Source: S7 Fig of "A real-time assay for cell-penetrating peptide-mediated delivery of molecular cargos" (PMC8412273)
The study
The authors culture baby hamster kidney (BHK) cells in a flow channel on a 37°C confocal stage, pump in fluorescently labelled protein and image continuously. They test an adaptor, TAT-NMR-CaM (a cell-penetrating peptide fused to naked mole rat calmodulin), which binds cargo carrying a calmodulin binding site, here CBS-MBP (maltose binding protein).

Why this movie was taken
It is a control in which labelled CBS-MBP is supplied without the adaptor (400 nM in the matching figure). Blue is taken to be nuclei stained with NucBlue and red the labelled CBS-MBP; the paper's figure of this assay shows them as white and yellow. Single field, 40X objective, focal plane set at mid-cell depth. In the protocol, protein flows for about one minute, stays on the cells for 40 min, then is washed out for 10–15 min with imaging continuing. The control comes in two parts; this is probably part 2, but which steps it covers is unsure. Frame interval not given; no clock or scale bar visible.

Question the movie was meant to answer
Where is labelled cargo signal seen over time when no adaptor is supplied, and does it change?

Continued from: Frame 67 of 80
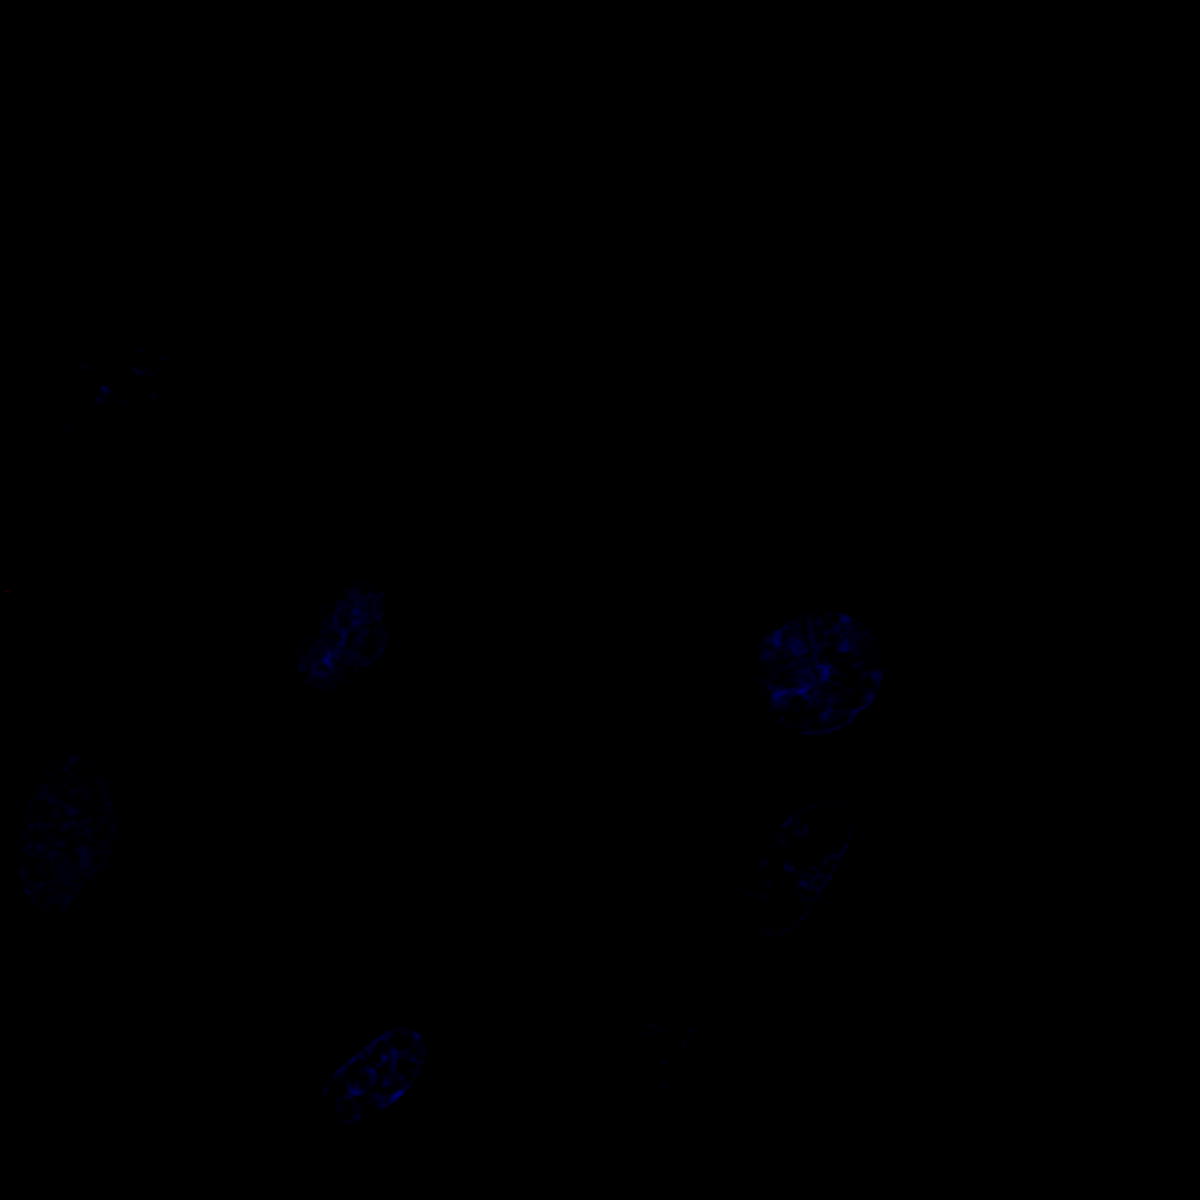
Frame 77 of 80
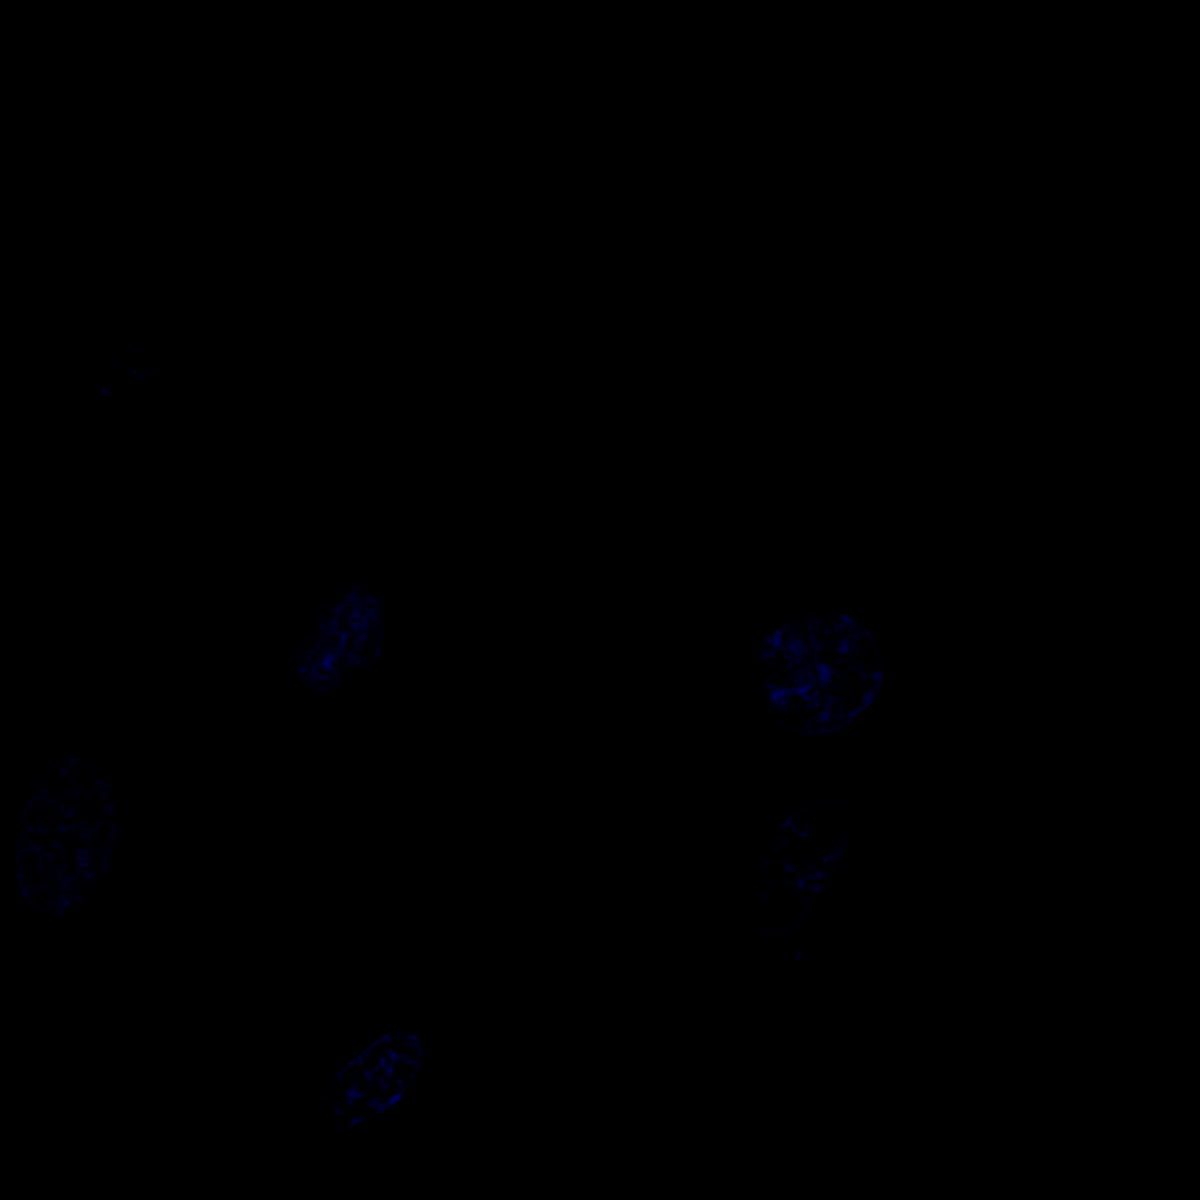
The BHK cells again retain no visible CBS-MBP while a few more small clumps pass through. A short streak and two fainter specks appear first, then one or two specks at a time in new places, each seen once and all away from the visible nuclei. None remains at the end. The supply is therefore sparse but not exhausted, probably because stragglers still drift in the medium, and their passage leaves no detectable deposit on or in the cells.

The cells hold their positions, and the clearest nuclei keep their chromatin foci, with no condensation or fragmentation. The right-central nucleus dims by nearly half and then recovers most of its signal; as it recovers, foci in the upper-left nucleus reappear and the left-edge nucleus dims. Bleaching or progressive damage would not give such opposite changes, so a small focus shift is likelier. Without the adaptor, the cells show no visible accumulation of cargo, consistent with a poorly permeant protein; related work reports that MBP cargos enter little on their own but are internalised with a TAT-calmodulin adaptor (PMC9720253). Uptake below detection or outside this plane remains possible.

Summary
CBS-MBP is a folded, hydrophilic protein that the plasma membrane should largely exclude. In the full system, TAT promotes uptake and calmodulin holds the cargo; here that adaptor is absent. There is no clock, so times are frame numbers, and each image is shown for two frames. The movie continues part 1 of this control on the same cells. In frames 1–23, CBS-MBP appeared as changing clumps, often about a dozen, probably aggregates carried in the medium, since they changed places or streaked while the nuclei stayed still. Frame 25 seems to catch an abrupt step during the scan: a few clumps remain in the upper third, with faint haze and none below. The haze then fell to a trace by frame 36, with a brief faint rise at frame 31, while several cells crawled and others stayed put. At frame 37 clumps returned abruptly and about half the nuclei vanished, suggesting renewed pumping with a focal shift, possibly cell loss. Clumps became sparse by frames 47–77, and none remained at frame 77. The surviving nuclei dimmed unevenly but showed no condensation or fragmentation, and no CBS-MBP built up in them.

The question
Without adaptor, CBS-MBP signal lies mainly in mobile clumps, mostly between nuclei, and occasionally overlaps one briefly (frames 9, 15, 17, 23). It changes by appearing, moving and clearing, not by accumulating in cells; the longest stays were one particle holding its place through frames 1–13 and one clump pausing in frames 39–42. The faint haze of frames 25–36 most likely lies in the medium or background. The companion movies help: with the adaptor, a fibrous and punctate cargo signal around the nuclei persists after the high background clears, whereas in part 1 of this control the cells look darker than the faintly labelled medium. Related work likewise reports little unaided entry of MBP cargos (PMC9720253). The movie answers partly: it shows no visible lasting accumulation (frames 1, 23, 36, 47, 77), but cannot exclude weak or out-of-plane uptake. No membrane marker is present, focus probably changed, display settings may differ between movies, and the dilute medium signal of part 1 is not displayed in frames 1–23, so sensitivity to dilute cytosolic cargo is unproven.

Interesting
First, CBS-MBP forms clumps, although MBP is generally very soluble, and in part 1 they become more numerous as the protein stays on the cells. Labelling or the binding-site fusion may promote aggregation, lowering the soluble dose. I am fairly confident these are particles in the medium, but not of their cause. Light scattering, and imaging the protein before and after centrifugation, with free dye as a control, would test this.

Second, one nucleus moved about two and a half widths in frames 25–31, but less than half a width in all of part 1. The cells may have become more motile after the fluid step, or images may be spaced further apart here. Confidence is low; time stamps and a buffer-only exchange would decide. A smooth, round body beside the right-central nucleus (frames 25–36), with weak NucBlue and a trace of CBS-MBP, also appeared then. It could be a leaky dying cell or an ordinary nucleus; a membrane-impermeant viability dye and z-stacks would tell.

Third, about half the nuclei disappeared at frame 37, including the stationary large central one; the fast-moving cell's was already mostly out of view. Flow may have detached weakly adherent cells, but a focal shift fits at least as well. Transmitted light, autofocus, z-stacks and a buffer-only flow control would separate these.

